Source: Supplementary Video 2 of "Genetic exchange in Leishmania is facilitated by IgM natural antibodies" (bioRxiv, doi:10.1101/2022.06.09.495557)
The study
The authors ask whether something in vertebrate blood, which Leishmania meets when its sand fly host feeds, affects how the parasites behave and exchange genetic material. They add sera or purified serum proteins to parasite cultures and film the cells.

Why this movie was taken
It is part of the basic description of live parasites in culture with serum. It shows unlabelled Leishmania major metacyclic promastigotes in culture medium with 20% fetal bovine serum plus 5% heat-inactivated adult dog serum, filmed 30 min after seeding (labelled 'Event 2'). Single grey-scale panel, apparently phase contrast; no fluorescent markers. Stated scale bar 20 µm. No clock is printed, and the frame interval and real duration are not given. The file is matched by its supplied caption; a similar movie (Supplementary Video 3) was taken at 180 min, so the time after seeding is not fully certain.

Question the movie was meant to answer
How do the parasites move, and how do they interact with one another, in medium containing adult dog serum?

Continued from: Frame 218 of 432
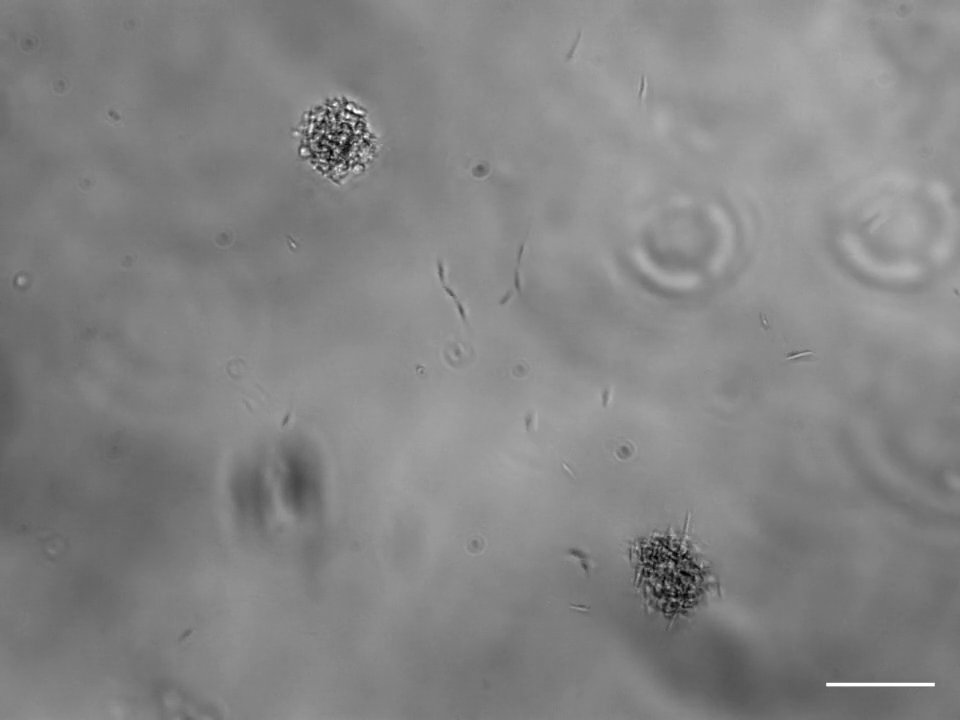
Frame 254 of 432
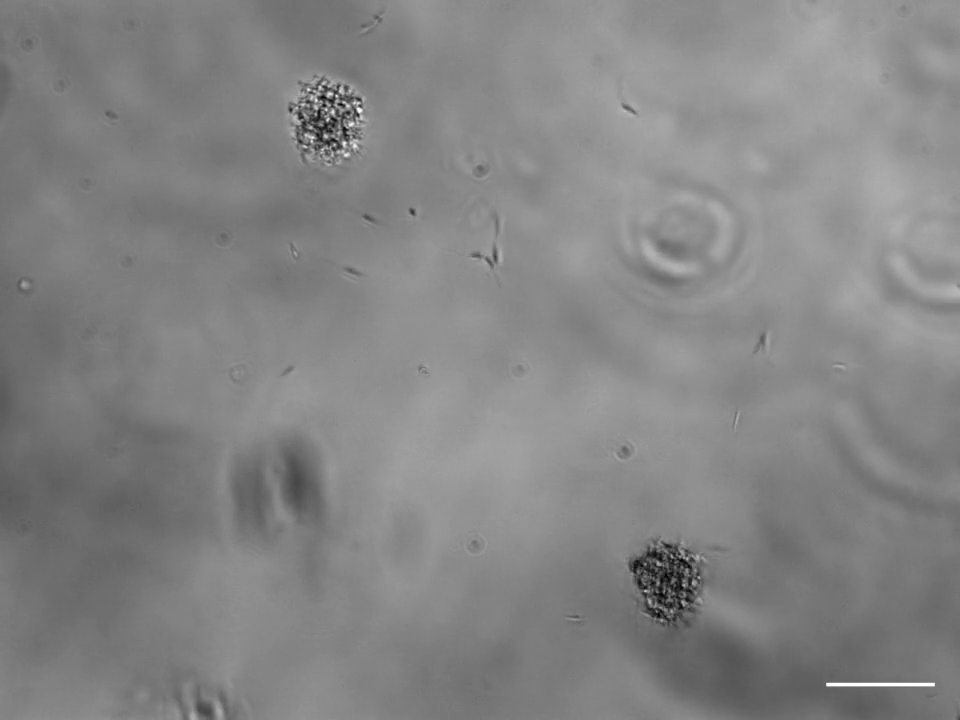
Two chains merge and one cell is released, so small groups both gain and lose members. The second chain swings until its end cell meets the middle of the central chain around frames 229–232, and the bodies and threads pull into a branched knot. The central chain's lower cell then peels away at about frames 236–242 and swims off alone. What remains opens into one string of about four bodies, including the second chain's far cell, and refolds into a branched group with fine threads, probably flagella, at its tips. Five would be expected from two three-cell chains, so one may be hidden or lost out of focus.

Three separate slender cells now lie between this group and the upper cluster, but only one is that released member. Another swims up from below, passing within a few micrometres of the knot without joining, and the third comes into focus from above. My earlier suggestion that established bonds outlast such meetings therefore needs qualifying.

Meanwhile the dark group left of the lower cluster advances about 10 µm, reaches its edge, breaks into short rods there and is no longer distinct. It could have been recruited, or have passed out of focus. The rod I proposed as a recruit at the upper edge is lost almost immediately, weakening that case.

To the right, two-cell forms still open and close in Vs. The upper cluster shifts about 4 µm and the lower about 2 µm.

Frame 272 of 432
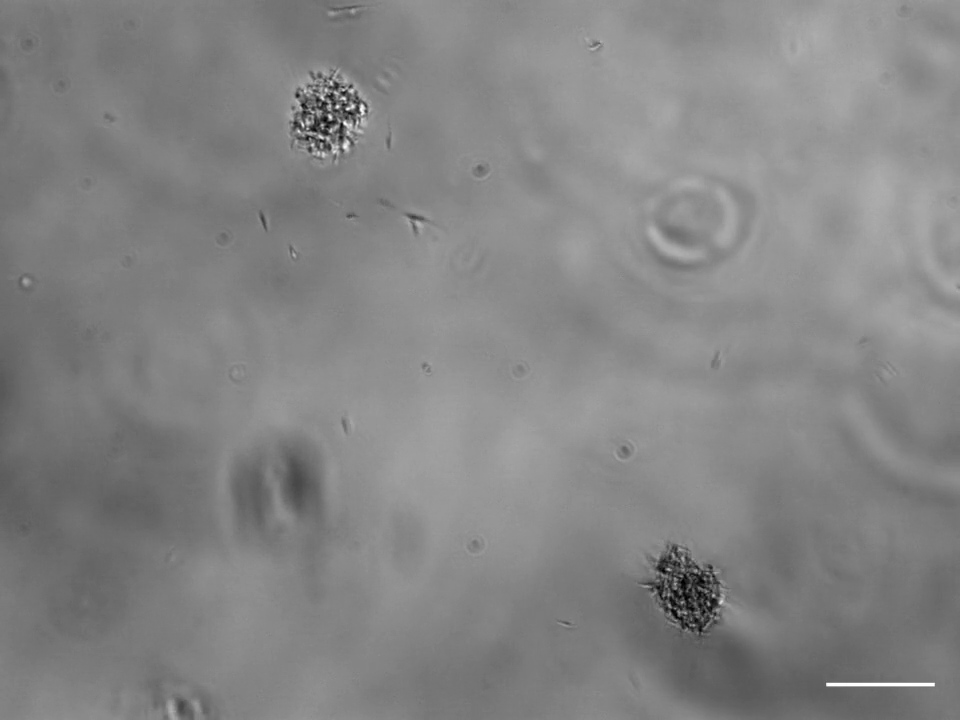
Most meetings now end without capture, so contact alone seems insufficient to make a lasting bond. One cell freed near the central chain swims about 18 µm, passing almost touching a second free cell, and continues alone. Another passes the remaining central group's tip, then stops about 4 µm short of the upper cluster. To the right, a single cell covers about 27 µm and overtakes a slower cell without pairing. Serum bridging, if responsible, may need longer contact or suitable orientation, though some passes could be at different depths.

Existing joints prove more durable. The central group folds, reopens into a branched form and advances about 15 µm, with threads at its tips consistent with flagella providing unbalanced thrust. The right-hand V closes, reopens and narrows again over about 9 µm.

The lower cluster shifts about 4 µm and becomes notched, with a more spiky fringe, suggesting mobile members or rotation. A rod beside its upper-right edge disappears from view, giving no sign of recruitment.

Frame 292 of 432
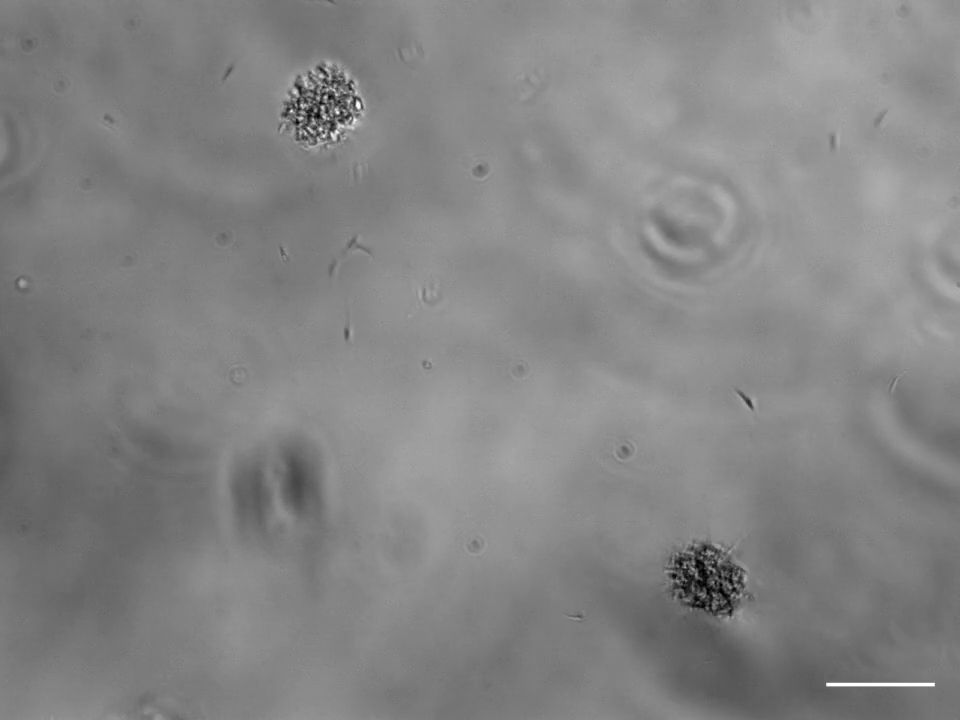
The central group makes a tip-to-tip contact that does not hold. A small free body that began about 5 µm beyond its tip meets that tip around frames 280–283, the two bending together into a hook. By frame 284 they are apart, and the free body moves off toward the upper cluster and blurs. The group keeps its own cells and moves about 12 µm, bending into an arch. Tip contact alone is therefore not enough for a lasting bond, though the bodies may have met at slightly different depths.

Below, a single promastigote swims about 17 µm toward the group's lower arm and is still several micrometres short. A thin thread, probably its flagellum, extends ahead of it and nearly reaches the arm, fitting the pulling tip-to-base beat.

Other swimmers escape capture. Two pass the upper cluster on opposite sides, covering more than 20 µm each. A rod appears at the lower cluster's upper-left edge midway, then is lost, so its fate is unclear. That cluster shifts about 4 µm and rounds up, losing its notch, through rotation or loose packing. The right-hand V reopens, then closes into one narrow spindle, which looks the same whether its cells align or overlap.

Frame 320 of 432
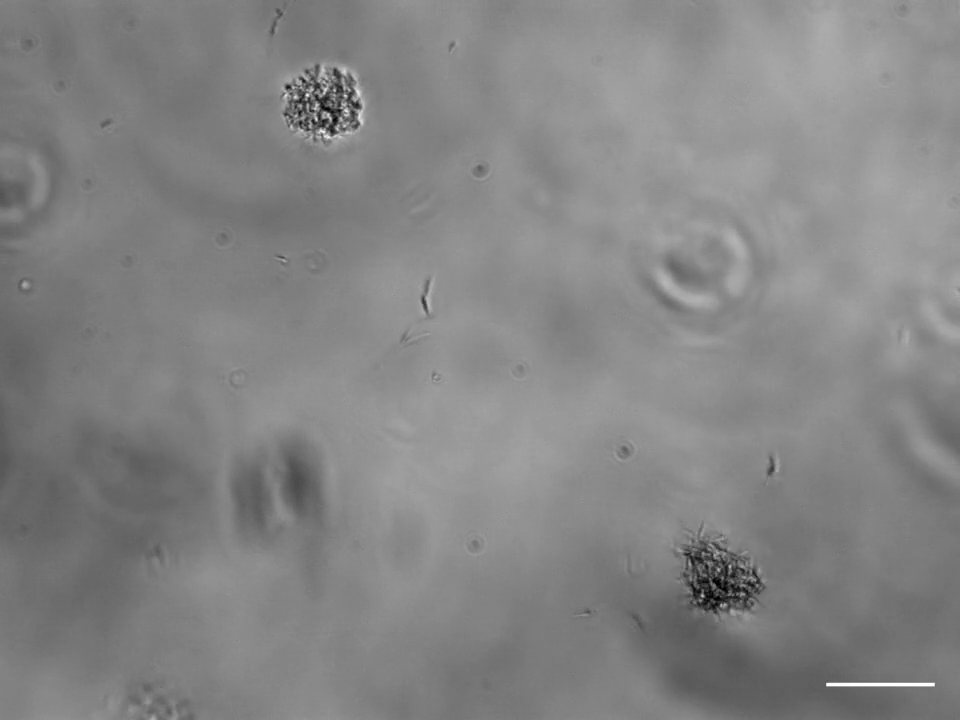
The central group's end cell picks up a partner, forming a V, so contacts seem to begin where cell ends meet. As the group travels about 17 µm, its arch straightens into a rod of cells. Its lowest cell then swings out on a thin link, while an elongated body that had been out of focus nearby rises into the focal plane. The two meet at one end around frames 315–316 and make the V. From then to the end the V hardly moves while the rod drifts a few micrometres, and only a faint thread spans the gap between them, so lasting attachment is not yet shown. The swimmer that had stopped short of the arm is not the partner: it brushes past the arm's tip near frame 296 and veers away.

The right-hand spindle reopens into a V, showing that both cells were still there. The pair covers about 13 µm toward the lower cluster, mostly early, then slows and folds without reaching it.

The lower cluster moves about 4 µm down and back, and changes from round to a spiky wedge. Slender rods jut from several sides midway and then vanish, fitting tethered members or rotation better than recruitment. A free swimmer passes it, covering about 17 µm, and escapes capture. The upper cluster barely shifts.

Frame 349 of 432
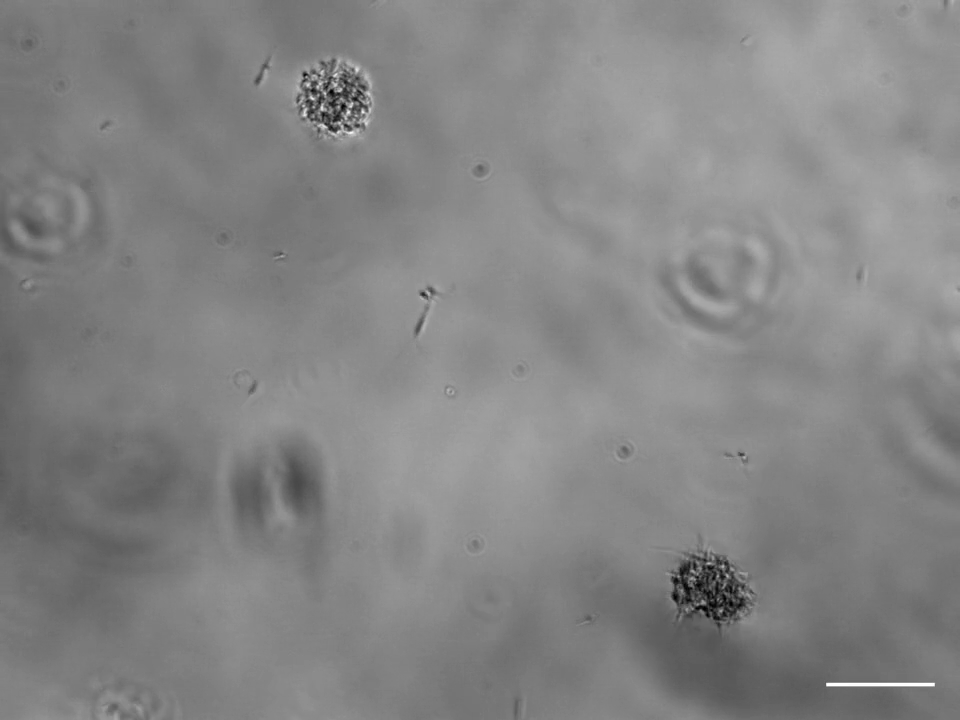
The central group keeps its own lowest cell, but the new partner's bond is less certain. The V at the lower end stays joined to the group by a thin link as both shift through about frame 333, which favours real adhesion, whether serum-mediated or intrinsic. One frame later only one dark body remains there, on a long wavy link, with a thread beyond its tip. The partner may lie exactly over it or have let go and left the focal plane. Meanwhile the upper part opens into a fork, giving a Y that then collapses into a compact knot above a single rod. With cells meeting at one branching hinge, opposing thrusts probably turn the group more than they move it, which fits its small net travel.

The right-hand pair likewise straightens nearly end to end, with fine threads at its outer ends, then folds again after drifting about 6 µm without nearing the lower cluster.

Another joined form, probably a pair, swims about 10 µm down past the upper cluster, coming within a few micrometres before veering off uncaptured. The lower cluster shifts about 3 µm and rounds from its wedge shape, extending a thin thread, probably a member's flagellum. Neither cluster visibly gains a cell.

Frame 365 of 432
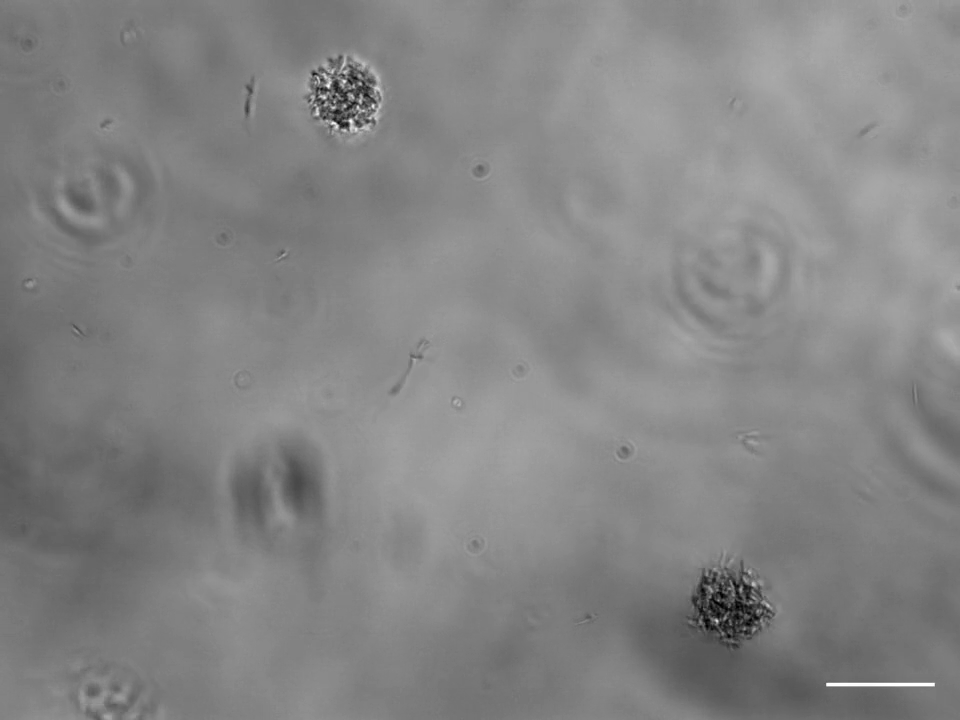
The central group now travels as a unit instead of mostly turning. Its compact knot reopens into a small fork and the whole Y moves about 10 µm, with the single rod leading. A thin thread, probably a flagellum, runs ahead of the rod's dark free end for much of the move, so this cell may be pulling while the forked cells trail behind it and oppose it less. The reopening also shows that the knot was tight folding, not fusion.

Single cells still go farther: one crosses about 34 µm left of this group, and another about 24 µm on the far right, so joining appears to cost speed.

The right-hand pair opens into a fan of perhaps three prongs while moving only about 4 µm. A third cell, flagella or defocus could explain this. The elongated form beside the upper cluster swims along and slightly away from it, uncaptured.

The lower cluster shifts about 5 µm and rounds up, its fringe changing constantly. A rod comes close to its upper-right edge but is then lost, so recruitment remains unproven.

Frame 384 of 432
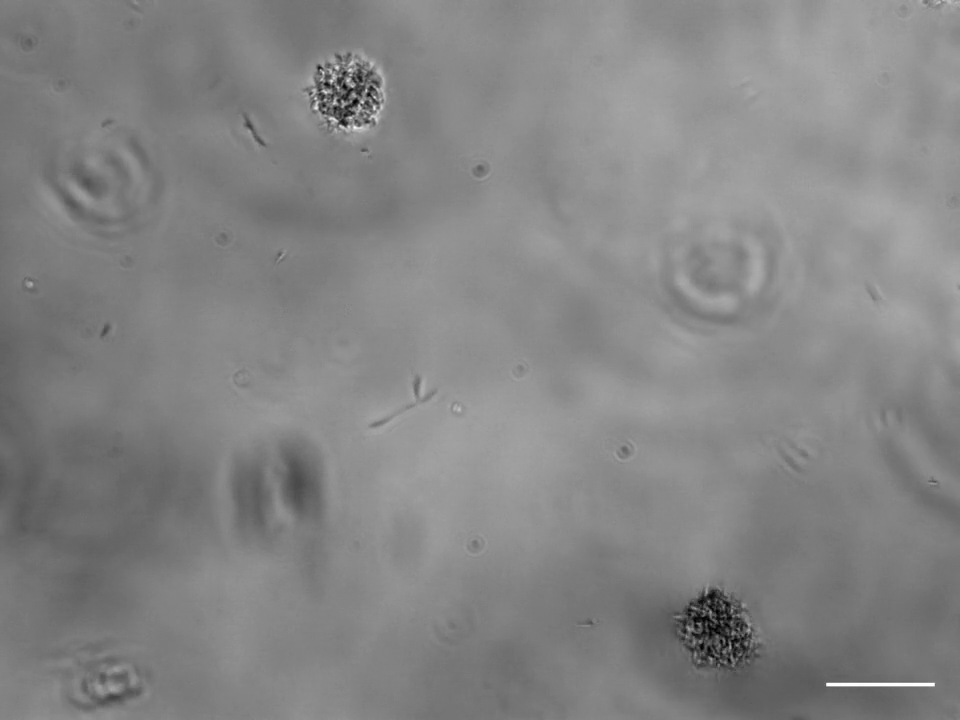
The central group keeps its joints under load, and opening its arms now costs it little progress. Its compact fork spreads into a wide Y while the hub and single rod move about 8 µm together, the rod swinging toward horizontal. Each arm is probably a separately beating cell, so the trailing forked cells can splay apart while the rod still leads.

The right-hand group drifts about 9 µm and blurs into parallel bars as it leaves the focal plane. The three prongs I saw earlier therefore cannot settle its cell number.

Free cells show steady propulsion and reorientation. One follows a smooth arc of about 30 µm on the right; another runs roughly 17 µm down the far-right side, then shortens and stalls, probably tipping toward the viewer.

The lower cluster moves about 5 µm, passing from round through a wedge to an oval. A small cell appears at the upper cluster's lower edge, then moves a few micrometres clear. Release is possible, but a swimmer passing above or below would look the same.

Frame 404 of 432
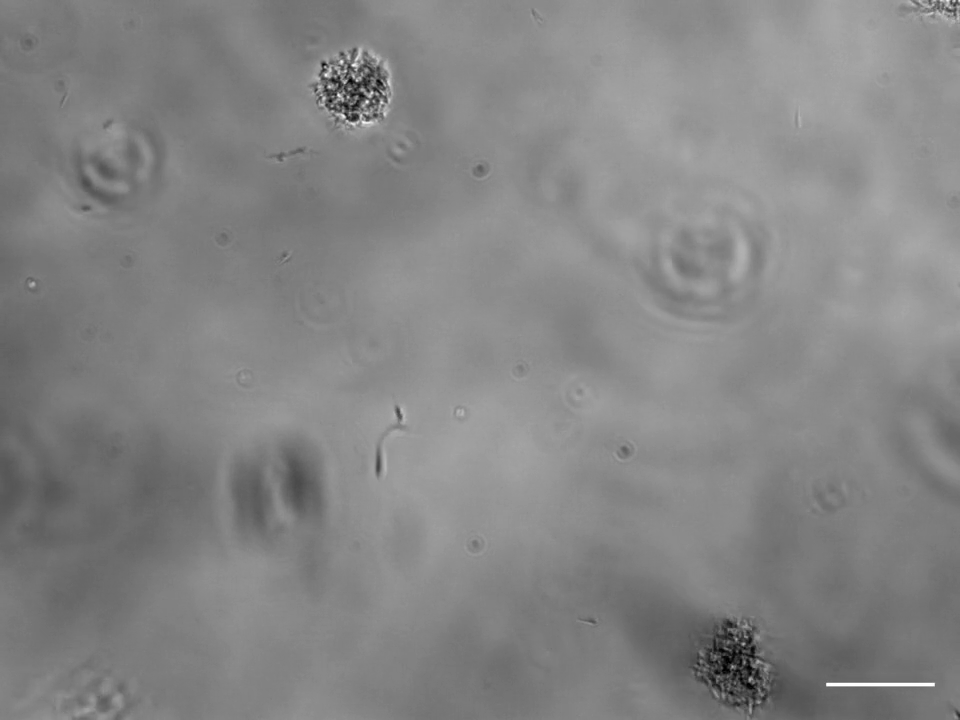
The central group's links bend without breaking, so the beating cells can steer as well as carry it. Its Y closes, reopens and curves into a hook as the hub moves about 6 µm and the leading tip swings downward. The leading arm is a dark body at the free end joined to the hub by a thin, curved link. That link may be the cell's tapered rear, another cell seen on edge, or a flagellum; the thread seen earlier ahead of the free end favours an outward-facing flagellum there, but it is not distinct now.

The lower cluster travels about 8 µm and stretches from round to ragged, while the upper shifts under 2 µm. A joined form turns level below the upper cluster, threads at both ends, but is not captured; the small cell there moves off and blurs.

A defocused swimmer covers about 23 µm toward the right-hand group, then is lost, so joining remains unproven. Another cluster enters at the upper-right edge, its fringe spiky with cell ends or flagella.

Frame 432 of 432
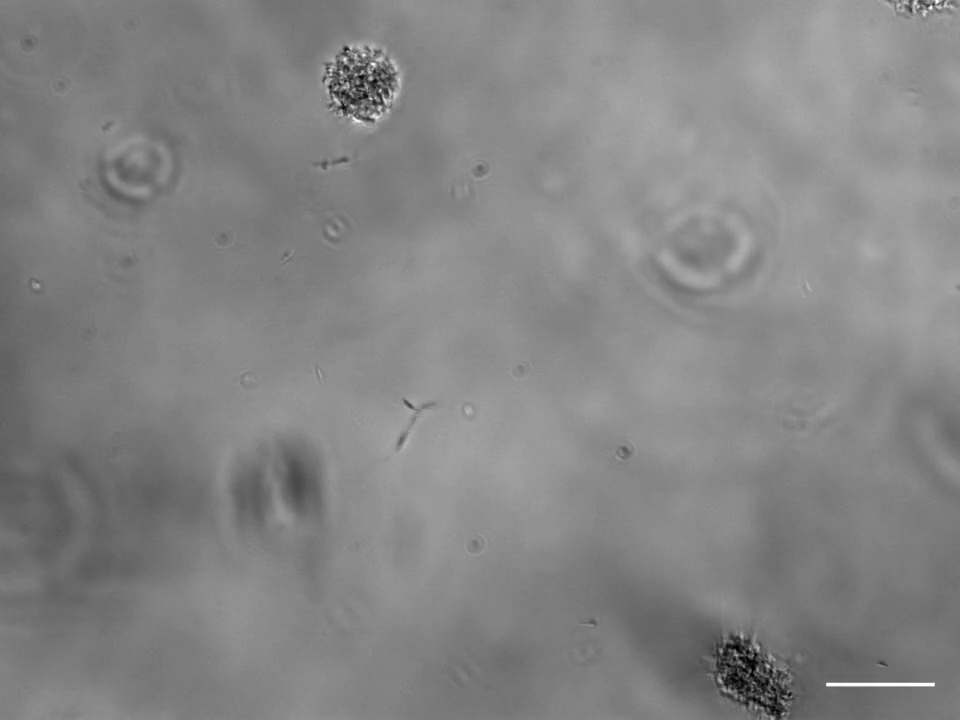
The central group ends the movie still joined and beating against its own hinge. Its Y opens, narrows, bends into an arc and nearly straightens before opening again into three arms, while the hub shifts only about 4 µm. A thread extends beyond the tip of the lower arm, clearest midway, supporting an outward-facing flagellum there. The joined form below the upper cluster slides about 8 µm past without capture, and the right-hand group travels about 15 µm, mostly early, too defocused to count its cells.

The lower cluster shifts about 3 µm and slants into an oblong, fine cell ends or flagella fringing its upper edge; the upper moves less than 2 µm and stays compact.

Across the movie, motile cells make many brief contacts and some lasting, flexible links, and chains both merge and shed cells, but no recruitment into a large cluster is proven and no fusion is seen. Antibody bridging by dog serum fits, but only a serum-free comparison could separate it from intrinsic adhesion.

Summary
Leishmania metacyclics swim by beating one flagellum. When cells adhere, their thrusts combine or oppose, so single cells travel farthest, small chains flex and turn, and large clusters creep. No clock is given, so times are frame numbers. Distances use the stated 20 µm bar, which makes cell bodies only 3–4 µm long; published metacyclics of a related species are 8–10 µm (PMC8238501) and companion movies suggest the bar spans about 50 µm, so true distances are probably about 2.5 times larger. Two compact clusters about 17 µm across, and chains of two or three cells, are present at frame 1. Chains bend at their joints and mostly hold, but one sheds its end cell at frames 59–60. At frames 229–242 two three-cell chains merge while one member peels away, leaving a branched group of about four bodies. That group touches a free cell without keeping it (280–283), acquires a partner at its end cell (about 315) whose fate is unclear after 333, then moves as a jointed Y through frame 432. The lower cluster travels about 55 µm net and the upper about 26 µm in diverging directions, probably from unbalanced thrust, though local flow could contribute. Their projected areas stay within about 10%, so neither visibly grows. Cell fusion is not seen, though unlabelled imaging could miss it.

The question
In dog serum medium, the parasites remain motile as single cells, flexible chains and compact clusters. They interact through frequent brief contacts and fewer lasting, hinged links, mostly near cell ends. The movie answers the descriptive question partly. Coexisting clusters and chains are clear in frames 1, 126 and 218; sustained joint movement is clearest in the chains and at frames 349–432. Large clusters exist from the start, so their formation is not seen; cells reach the lower cluster's edge and disappear there (107, 236–250), but recruitment is not proven. This movie has no control of its own. A companion movie of metacyclics in fetal serum alone, also at 30 min, shows free swimmers and brief contacts but no compact clusters, which points to the dog serum for the clusters. It does not identify the binding molecule, and a few touching cells alone are not diagnostic. Genetic exchange cannot be judged, and the time after seeding is uncertain.

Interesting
First, chain joints bend sharply without breaking, and threads, probably flagella, extend from outer ends (frames 93, 199, 358, 416). Cells may bind by their rear ends, leaving flagella free. Yet threads also span gaps between cells (199) and from a chain to the cluster (108–110), so flagella may make the first, weaker contact. I am confident of the flexibility, but unsure of polarity. Labelling flagella and posterior ends during high-speed imaging would test this.

Second, many swimmers pass close to clusters without capture, while small groups shed (59–60) and merge (229–242). Bonds may need end-on orientation or longer contact, or cluster surfaces may be saturated. Confidence is moderate, because depth can mimic contact. Three-dimensional tracking with two differently labelled populations, across serum or IgM doses, would measure capture and release.

Third, the clusters move differently: the lower, with its changing, spiky outline, goes about twice as far as the rounder upper one. Loose packing or outward flagella may leave more unbalanced thrust. I am confident of the movement, but the link to packing is speculative. Tracking many clusters alongside inert beads, with and without flagellar paralysis, would separate propulsion from flow.

